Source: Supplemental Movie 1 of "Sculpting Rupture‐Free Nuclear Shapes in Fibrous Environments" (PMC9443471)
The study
The authors place cells on suspended, fibronectin-coated polystyrene nanofibers of controlled diameter and spacing, which mimic fibrous extracellular matrix, and study how cell spreading, the cytoskeleton, contractile force and nuclear shape depend on the fibers.

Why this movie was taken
It is part of the basic description of the spreading assay. A droplet of cell suspension is placed on the fibers and filming starts at once. The printed label reads "Single cell spreading on two suspended fibers". Single panel, greyscale transmitted-light time-lapse with no fluorescent marker. The dark, roughly horizontal lines are the fibers, which in this assay are about 10-12 µm apart and fixed at both ends to thicker support fibers about 250 µm apart. The cell is probably an untreated C2C12 mouse myoblast, the line used in the matching figure; the cell line and fiber diameter are not stated for this movie. The printed clock (h:min:sec) runs from 00:00:00 to 01:02:00. Scale bar 25 µm.

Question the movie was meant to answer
How do the shape and extent of a single cell, and the fibers it touches, change over about the first hour after contact?

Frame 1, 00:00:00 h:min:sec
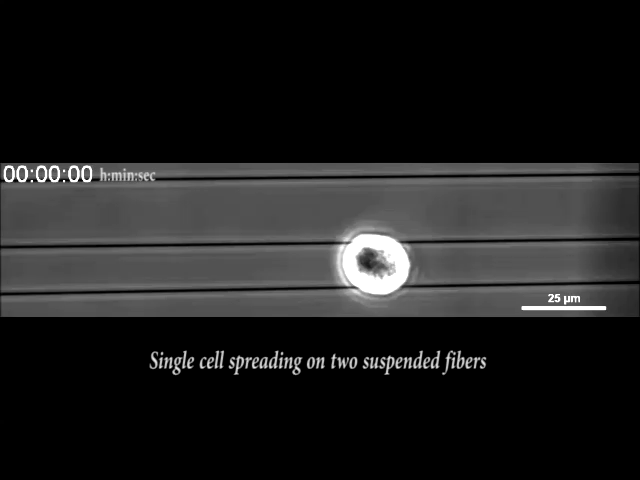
A single suspended cell, probably a C2C12 myoblast, has just met two fibronectin-coated nanofibers and is still in its detached, rounded state. Detached adherent cells are held nearly spherical by cortical actomyosin tension, with folds and blebs storing spare membrane. This one fits that picture: it is about 18-20 µm across, smooth in outline and without visible protrusions, and it refracts strongly enough to form a thick bright rim, as a tall, unflattened body does.

The cell is wider than the roughly 13 µm gap, so it overlaps both fibers at once. Only these two strands offer ligand, with open medium between them. In other spreading assays, integrins bind fibronectin and cluster, Rac- and Arp2/3-driven actin polymerization pushes the membrane outward, and myosin II then loads the maturing adhesions. Here adhesion should be confined to the fibers, so protrusion will probably run along them, and the cell's contraction may bend them inward, since they are anchored only at their distant ends.

Both fibers still run straight past the cell, so no inward pull is detectable yet. A single transmitted-light view cannot tell whether integrins have already engaged or the cell is merely resting on the fibers. The next hour tests how this sphere becomes a spread, tension-bearing cell.

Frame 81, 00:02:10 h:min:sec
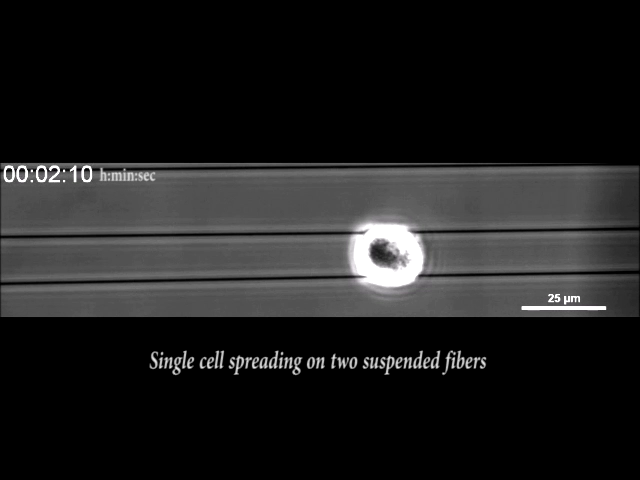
The cell stays rounded for nearly two minutes, then shows what may be its first engagement with the fibers. Up to about 00:01:50 its smooth outline and width hardly change, so cortical tension still dominates. By 00:02:10 the margin has become angular where it crosses the strands: it is flattened along the outer side of the upper fiber, and a small corner points along the lower one. In other spreading assays, early integrin–fibronectin bonds let the membrane conform to ligand before actin-driven protrusion begins, and this is probably the same step, here confined to the fibers. The darker, rounder cell centre appears at the same time, so a focus shift could account for part of the change.

The fibers remain straight and about 13 µm apart, giving no sign of contractile loading. Cell and fibers shift sideways together, which is field drift; the cell's slow displacement of a few micrometres along the featureless fibers could be drift or sliding, and is not evidence of migration.

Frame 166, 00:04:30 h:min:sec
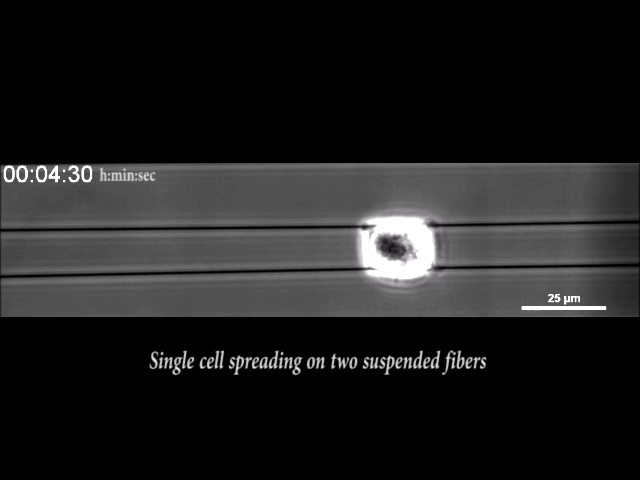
The cell is now gripping both fibers, starting to spread along them and already drawing them together. The angular margin has persisted and sharpened, which favours real adhesion over the focus shift I considered earlier. Through about 00:03:40 the body slowly squares off, with corners forming where its edge crosses the strands and flatter free sides between them. Around 00:04:10 small dark thickenings appear on the upper fiber beside the cell, and by 00:04:30 one also shows on the lower fiber at the leading corner. They reach only about 2 µm past the body and are probably the first thin, actin-driven protrusions, wrapping the strand where integrins find fibronectin.

The body has widened by barely 1 µm and still refracts strongly, so it remains tall, its spare membrane and cortex largely undeployed. Yet the fiber spacing beside it falls steadily, by about 0.2-0.4 µm at the two ends, and the free spans begin to tilt toward the cell. Detectable pull therefore begins with attachment, before any arm has formed. Cortical actomyosin tension that already held the sphere round is a likely source, transmitted as soon as the corners are bound.

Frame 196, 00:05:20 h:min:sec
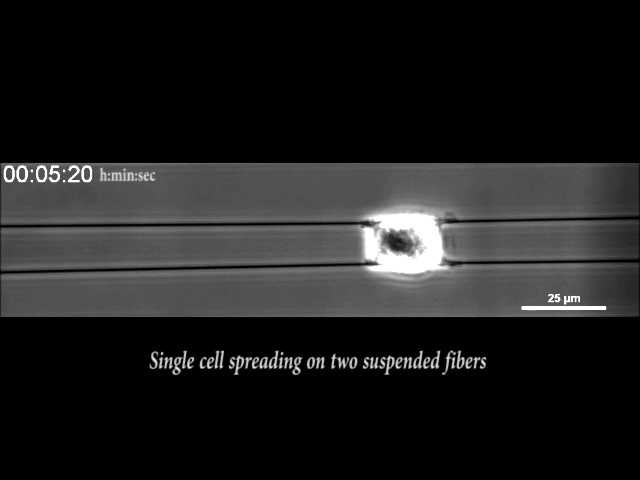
The cell moves from gripping the strands to extending recognisable protrusions along them. It changes little until 00:05:00; by 00:05:20 its corners have become tapered extensions hugging both fibers. Most of this change falls in the last 10 s step, when the whole field also jumps, so a short unrecorded gap is possible and the speed should not be read literally. On the leading side the extensions reach roughly 4-5 µm past the body, about twice the earlier distance, and a small lobe stands off the upper fiber. That lobe is probably an actin-driven membrane ruffle, although an unlabelled view cannot exclude a bleb. Thickenings also lie on both fibers at the opposite end, so the cell is spreading bidirectionally, unequally for now.

Where the free edge meets the lower fiber, it now sweeps outward in a concave curve, as tensed membrane and cortex do when drawn between a fiber-bound tip and a still tall body. The less refractile interior looks broader, hinting at early flattening, but focus may contribute.

The fibers are drawn in by another 0.3 µm or so, to about 12.5 µm apart beside the cell, so pull grows together with protrusion and not after it.

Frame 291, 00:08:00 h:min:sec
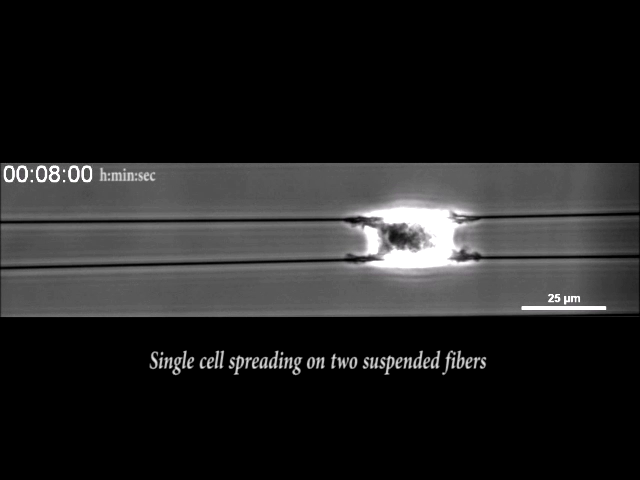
The cell now spreads along all four fiber contacts, and the end that lagged has caught up. Span from tip to tip grows fairly steadily from about 29 to 40 µm, while the refractile body lengthens only from about 23 to 26 µm, so protrusions advance well ahead of the tall cell mass.

The protrusions are restless: irregular flaps rise on either side of the upper fiber around 00:06:20-00:07:00, another stands off the lower fiber at 00:07:30, and the tips then lie longer along the strands. This flickering favours actin-driven ruffles over the smooth bleb I left open earlier; probably they sample around each strand, and integrin bonds hold the membrane that lands on fibronectin. In C2C12 cells on similar fibronectin-coated fibers, such ruffles coil around the strand as the tip advances (PMC10497540), which would also show flaps on alternating sides; a single plane cannot tell coiling from rising and falling.

Both free edges between the fibers now curve inward, consistent with tensed cortex suspended between anchored corners. The less refractile interior elongates along the fibers, suggesting the body is starting to follow. The fibers come another 0.3 µm closer, now about 1 µm nearer each other than at the start, so inward pull is real and rising.

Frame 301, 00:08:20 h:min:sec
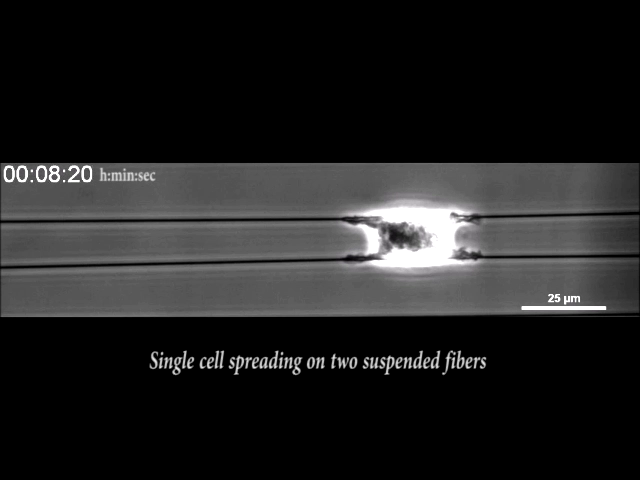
The cell's protrusions keep remodelling at the fiber contacts while its body stays put, as expected over only 20 s. At the two leading contacts, the membrane flaps change shape between successive views: a small projection at the base of the upper protrusion thickens into a rounded, curled knob, and the flap standing off the lower fiber broadens and then looks more open and folded. Reshaping within about ten seconds fits actin-driven ruffles that fold back when they do not land on fibronectin, although a small bleb could also look like the knob. The trailing pair lie flatter along their strands and change less, so they are probably more firmly adhered.

Tip-to-tip span grows by at most about 1 µm, near the limit of what can be measured here and not clearly different from the earlier pace. The refractile body, the concave free edges and the fiber spacing are essentially unchanged, so this interval adds no evidence for increasing contractile pull.

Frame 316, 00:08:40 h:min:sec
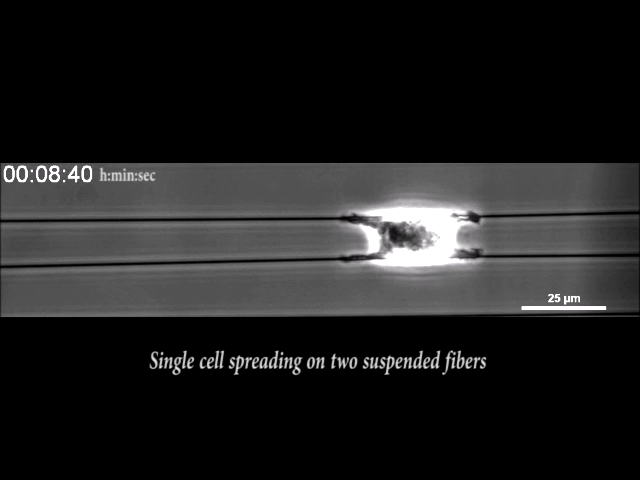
The cell keeps remodelling its leading protrusions without measurably advancing them. On the upper fiber, the open, forked flap at the leading contact gathers over about 20 s into a dense, compact knob at the tip. On the lower fiber, the raised, folded flap settles into a lower profile closer to the strand. Both changes fit actin-driven ruffles folding back or being drawn down, with membrane that touches fibronectin probably held by integrins. The knob could equally be membrane bunching as a protrusion stalls, and a focus change could sharpen it.

The trailing pair are not entirely static: a small irregular projection appears near the upper tip, while the lower one lies thin along its fiber. Their flatter form therefore does not mean that protrusion has stopped there.

Tip-to-tip span stays near 41 µm, and the tall body, the concave free edges and the fiber spacing are unchanged within measurement error. The cell is reworking existing contacts, with no new evidence of contractile loading.

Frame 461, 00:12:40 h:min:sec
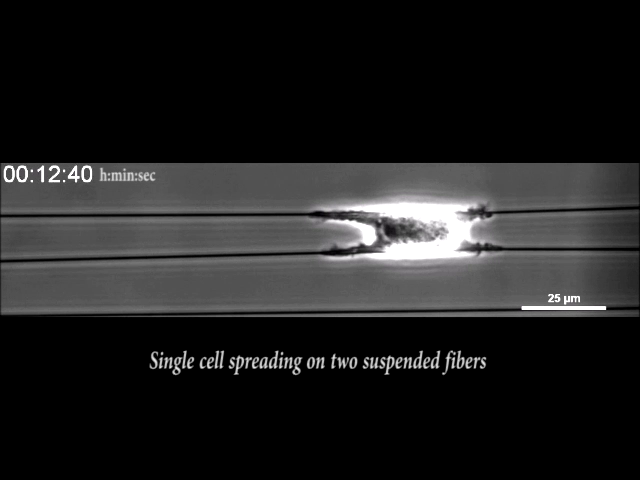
The cell resumes spreading along both fibers, so the stalled protrusions at 00:08:40 were only pausing. Tip-to-tip span grows from about 42 to 57 µm, quickly until about 00:10:40, slowly until about 00:12:00, then faster again. The formerly trailing end gains more ground, so "leading" and "trailing" no longer describe a lasting polarity.

Flaps rise and change at several contacts: one stands off the upper fiber at the trailing end at 00:10:40, and another hooks at the opposite end at 00:12:00. The trailing flap later gives way to a long, low extension, probably as actin-driven ruffles reach fibronectin and integrins hold them.

The cell body is now following: its granular interior lengthens by about a fifth, and the free edges become more deeply concave as membrane and cortex stretch between advancing corners. It remains highly refractile, so flattening is incomplete.

The cell also pulls clearly harder: fiber spacing beside it falls by a further 0.6 µm at the formerly trailing end and about 1 µm at the other, and the free spans tilt more steeply toward it. The fall is gradual and tracks the lengthening, so contraction builds during spreading.

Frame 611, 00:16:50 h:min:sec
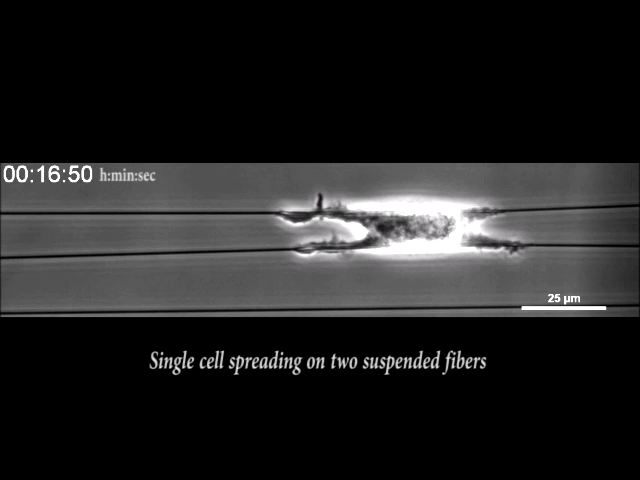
The cell keeps spreading in both directions, mainly by lengthening its four fiber-bound protrusions; tip-to-tip span grows from about 57 to 74 µm, close to the earlier pace. The ends take turns: the extension on the lower fiber at one end advances about 7-8 µm by 00:14:10 and then stalls, while the opposite pair gain 8-10 µm by a more sustained advance.

Ruffling continues on both sides of the strands and well behind the tips. A spike standing into the gap at 00:15:30 becomes a low fold by 00:16:10 and a flatter extension by 00:16:50, consistent with actin-driven membrane being drawn onto ligand or swung around the strand. A 5 µm finger beside the upper fiber may be another ruffle seen edge-on.

The granular interior lengthens modestly, and the faster end's free edge follows by only about 2 µm, so its arc deepens. The body stays refractile and tall. Inward pull keeps rising alongside spreading: the fibers close by roughly another 0.5-0.6 µm beside the cell, and even well out along the free spans the gap narrows by a similar amount.

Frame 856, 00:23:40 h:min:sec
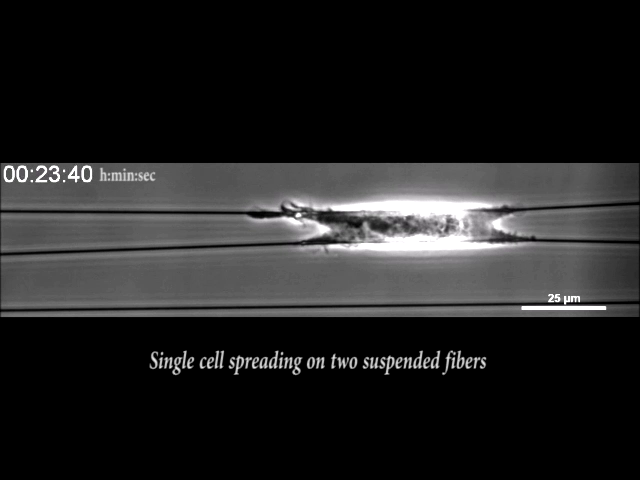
The cell's body now catches up with its protrusions as the sheet between the fibers fills in. The two free edges advance outward by roughly 11 and 6 µm, while tip-to-tip span grows only from about 74 to 85 µm. Granular landmarks in the interior barely move after about 00:20:20 as the nearer edge passes outward, so the cell is spreading rather than sliding. The ends lose much of their refractility, indicating flattening, probably as cortex and stored membrane are drawn out between anchored corners.

Individual tips remain unstable. The longest upper extension hooks off its fiber and shortens by about 4 µm by 00:21:20, its end closing into a small curl, then re-extends about 8 µm along the strand, as expected if weakly held actin-driven membrane peels away and re-adheres.  A ruffle coiling around the strand could also look like this. Its lower partner stalls and flattens.

Contractile loading keeps building: fiber spacing beside the cell falls by about 1.5-2 µm, mostly by 00:21:20, to roughly 9 µm, with both fibers moving inward relative to the unattached neighbouring fiber. Myosin II is the likely source, although cortical and membrane tension could contribute.

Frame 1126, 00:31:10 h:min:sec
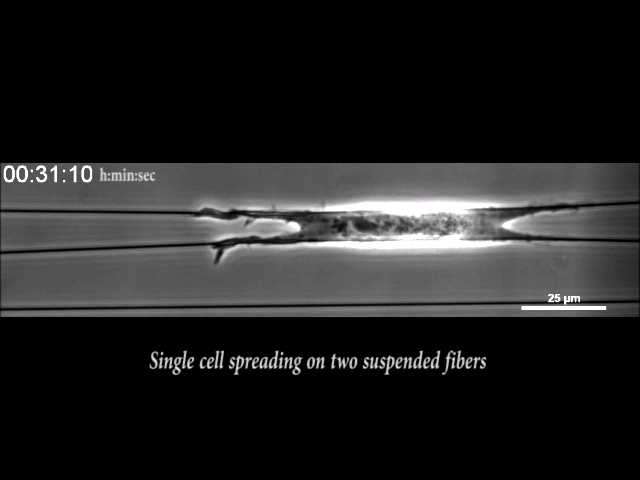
The cell shifts back to extending its fiber-bound protrusions, with its body following more slowly. Tip-to-tip span grows from about 85 to 113 µm, faster than in the previous interval, while the two free edges advance only about 8 and 3 µm, leaving deep, narrow arcs between long arms.

The previously stalled lower protrusion beside the longest upper one now advances steadily by about 24 µm, nearly catching its partner; the upper protrusion at the opposite end gains about 17 µm, while its lower neighbour makes little net progress. Protrusion is therefore probably regulated locally at each contact. The longest upper arm pauses as its tip bulges at 00:28:40, then resumes as the bulge thins, consistent with gathered membrane being deployed along fibronectin. By 00:31:10 a roughly 5 µm side branch stands off near the lower tip, probably an actin-rich ruffle without a fiber to hold it.

The sides remain refractile, so flattening is incomplete. The fibers are still drawn inward, but unequally: spacing falls by only about 0.3-0.4 µm at the slower end and by roughly 1 µm or more at the end whose arms and edge advance most. Part of that second change may come from the cell's grip moving outward along the fibers, so total pull is rising more slowly than before.

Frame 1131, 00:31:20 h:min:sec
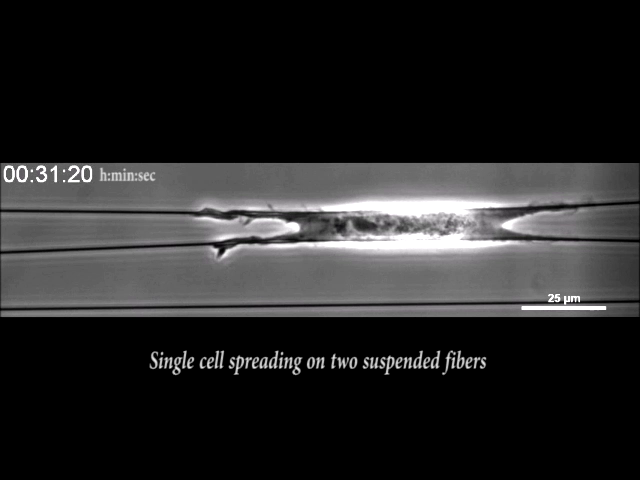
The cell pulls back the side branch it had pushed off its long lower arm, while the arm itself keeps its place on the fiber. In 10 s the branch goes from a slender finger standing about 6 µm off the strand to a wedge of about 4 µm with a broader base. This supports the earlier reading of an actin-rich ruffle with no ligand to hold it: the nearest neighbouring fiber lies roughly 19 µm from the strand, so integrins had nothing to bind at its tip. Retrograde actin flow and membrane tension probably draw it back, although a fold tilting out of the focal plane, for instance while coiling around the strand as C2C12 ruffles do on similar fibers (PMC10497540), would also look shorter.

Fine spikes beside the upper fiber at the same end look clearer, perhaps filopodia or retraction fibers, but a slight focus change could reveal them. Tip-to-tip span, the free edges, body refractility and inward fiber bend do not measurably change, so this is local remodelling, with no detectable change in overall spreading or contractile load.

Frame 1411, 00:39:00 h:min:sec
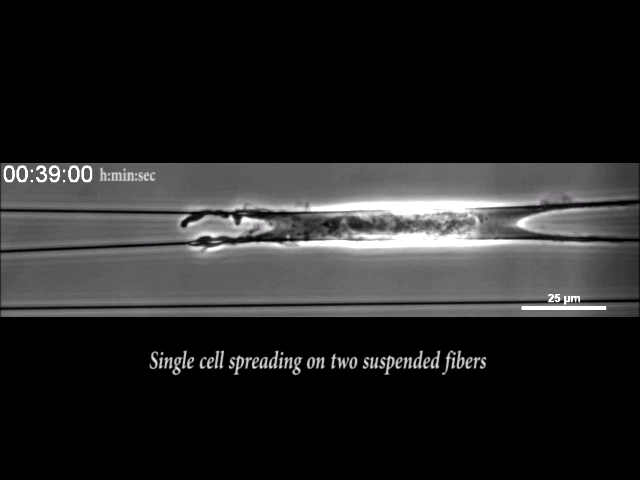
The cell mainly fills the gap between its arms over this interval. The free edge beside the restless arms advances about 8 µm and the opposite edge about 4-5 µm, while interior granular landmarks stay put, so the sheet is extending rather than the cell sliding. The newly filled ends refract weakly, so they are probably thin, but the flanks remain bright and the body is still tall.

The two neighbouring arms behave independently. The lower one has absorbed its side branch by 00:32:40, gains roughly 7 µm, then stalls. The upper one shortens by about 5 µm until 00:35:20, gathering into a knob, then re-extends about 10 µm past it by 00:37:50; its tip has curled off the fiber by 00:39:00. Meanwhile the knob drifts toward the body, suggesting poorly anchored, actin-rich membrane carried rearward, probably by retrograde flow, while new protrusion finds fibronectin ahead.

The inward fiber bend is unchanged, so contraction seems sustained. The far arms' tips are too indistinct to measure total span reliably.

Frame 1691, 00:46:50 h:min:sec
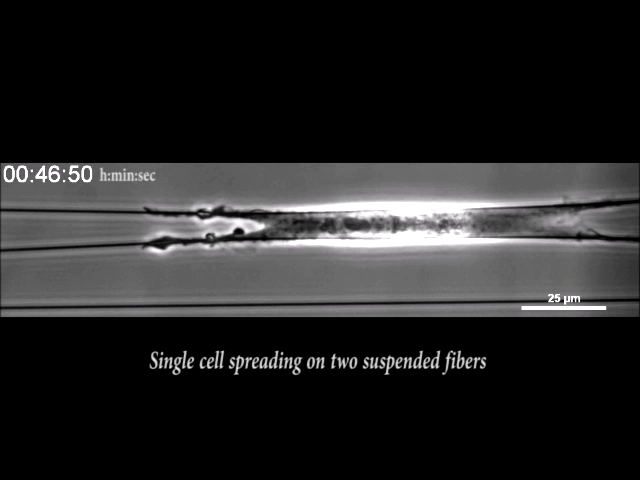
The cell tests the open gap, forms a brief bridge there, loses it, and returns to the fibers. The upper arm's curled tip bends inward and a thin flap rises from the lower arm; they join, at least in projection, by about 00:40:40 and stay linked for a little over a minute. The link thins to a narrow strand, breaks by about 00:42:00, and the curl later folds back onto its fiber. The lower arm then advances about 14 µm by 00:45:40 and pauses with a broadened tip; the upper gains roughly 12 µm, mostly in the last 70 s. Probably actin-driven protrusion persists only where integrins find fibronectin, and membrane touching membrane gives no lasting hold.

Folds left behind the new tips move toward the body, one rounding into a knob that travels about 5 µm in four minutes, supporting the idea that retrograde flow carries loosely held membrane rearward.

At the opposite end, the free edge fills about 8 µm by 00:45:40, then its bright arc fades into a grey veil, probably a thin lamella between the arms. The edge beside the restless arms barely advances. The flanks stay tall. The inward fiber bend holds nearly steady until about 00:46:00; over the last minute, as the veil spreads, the fibers begin to draw in again, by about 0.3 µm at that end.

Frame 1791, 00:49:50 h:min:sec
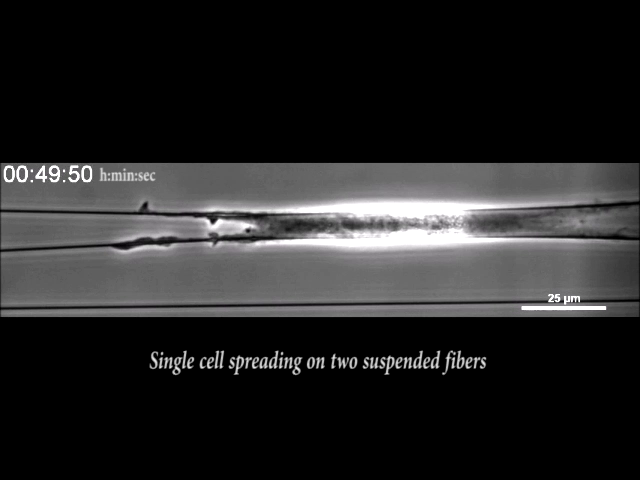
The cell tightens its pull on both fibers while one arm advances and its neighbour loses its grip. Fiber spacing beside the body falls by about 0.4-0.6 µm, at both ends, continuing the tightening that began as the lamella spread across the gap opposite the restless arms. A contractile sheet spanning the fibers would pull them together in this way, so the lamella is probably contributing, but the timing alone does not prove it. The flanks stay tall.

The lower arm's tip stays put until about 00:48:20, its broad end throwing a flap below the strand. It then gains roughly 9 µm in two bursts, flattening along the fiber each time, probably as actin-driven membrane finds fibronectin. The upper arm makes no net advance: its tip rears off the strand as a finger about 5 µm tall at 00:47:50, then shrinks to a wedge, as expected of a protrusion without ligand.

Older folds keep moving rearward: one on the upper arm drifts about 3 µm into a wedge facing a lower knob, without bridging. The knob nearest the body moves about 2 µm, mostly by 00:47:30, then shrinks. The free edge meanwhile blunts and fills about 3 µm.

At the opposite end the thin lamella seems to extend farther, but its edge is indistinct. Interior granules blur abruptly in the last 10 s, probably from refocusing; the fiber tightening starts well before that.

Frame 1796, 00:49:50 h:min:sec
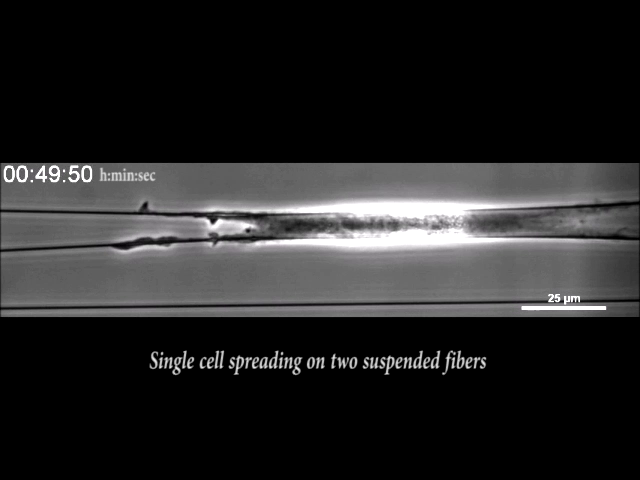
The cell shows no change here, and none should be read as a pause: the clock stands at 00:49:50 in both views, so this is the same moment repeated. The arm tips, the wedge rearing off the upper fiber, the folds, the tall flanks and the inward fiber bend all match. The repeat therefore says nothing about whether protrusion or contraction has stalled.

The still view does support the earlier reading of a thin lamella at the end opposite the restless arms. There the cell spans the gap between the fibers as a weakly refracting sheet with faint lengthwise streaks and a few small dark granules, unlike the bright, tall flanks. The streaks could be membrane folds or actin bundles aligned with tension between the fibers' contacts, but an unlabelled view cannot tell which.

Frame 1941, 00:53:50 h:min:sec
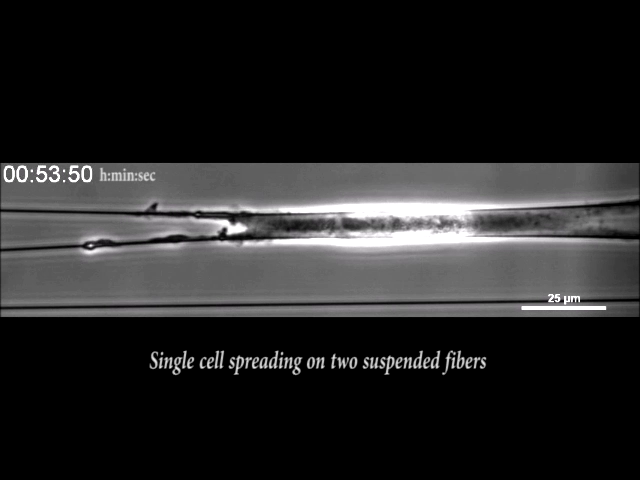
The cell advances its lower arm again while loosely held membrane on both arms is carried toward the body. The lower tip gains about 4 µm by 00:50:30, stalls as a flap below the strand rears into a wedge, then flattens and advances to a net gain of about 9 µm by 00:53:10 before rounding into a refractile swelling. Actin-driven extension is probably restarting each time membrane reaches fibronectin.

The fold behind that tip and the upper arm's wedge both move rearward by 2-3 µm, and the upper fold nearer the body by about 6 µm, while interior granules stay put. That supports retrograde flow over whole-cell sliding, although the wedge may simply mark a retracting tip. Flaps flare on the upper arm from 00:50:30 to 00:52:30, then gather into a compact knot without advancing it.

The folds crowd near the free edge, which gains only about 2 µm, early on, and no stable bridge forms. The tall flanks persist. The fibers draw in by a last 0.2 µm or so, mostly by about 00:50:30, then hold, so contraction has reached a new steady level.

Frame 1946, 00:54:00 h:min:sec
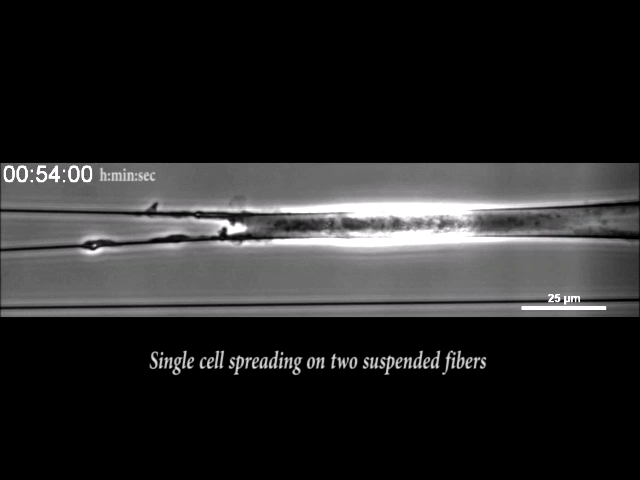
The cell mainly reworks loosely held membrane here, with no measurable spreading in 10 s. Beside the free edge, the compact knot on the upper arm flattens as a faint, rounded outline appears about 4 µm off the outer side of the fiber. This is probably gathered membrane reopening as a thin ruffle into medium without ligand. A bleb is also possible, since its outline is rounded and it appeared quickly, and an unlabelled view cannot separate the two.

At the lower arm's tip, the refractile swelling starts to shrink and lengthen along the strand, and its bright core shifts roughly 1 µm toward the body. The membrane may be settling onto fibronectin or starting to retract; the arm has not yet advanced again.

The upper arm's wedge and the free edge hold position. The flanks stay tall and the inward fiber bend is unchanged, so this local remodelling comes with no visible change in contractile load.

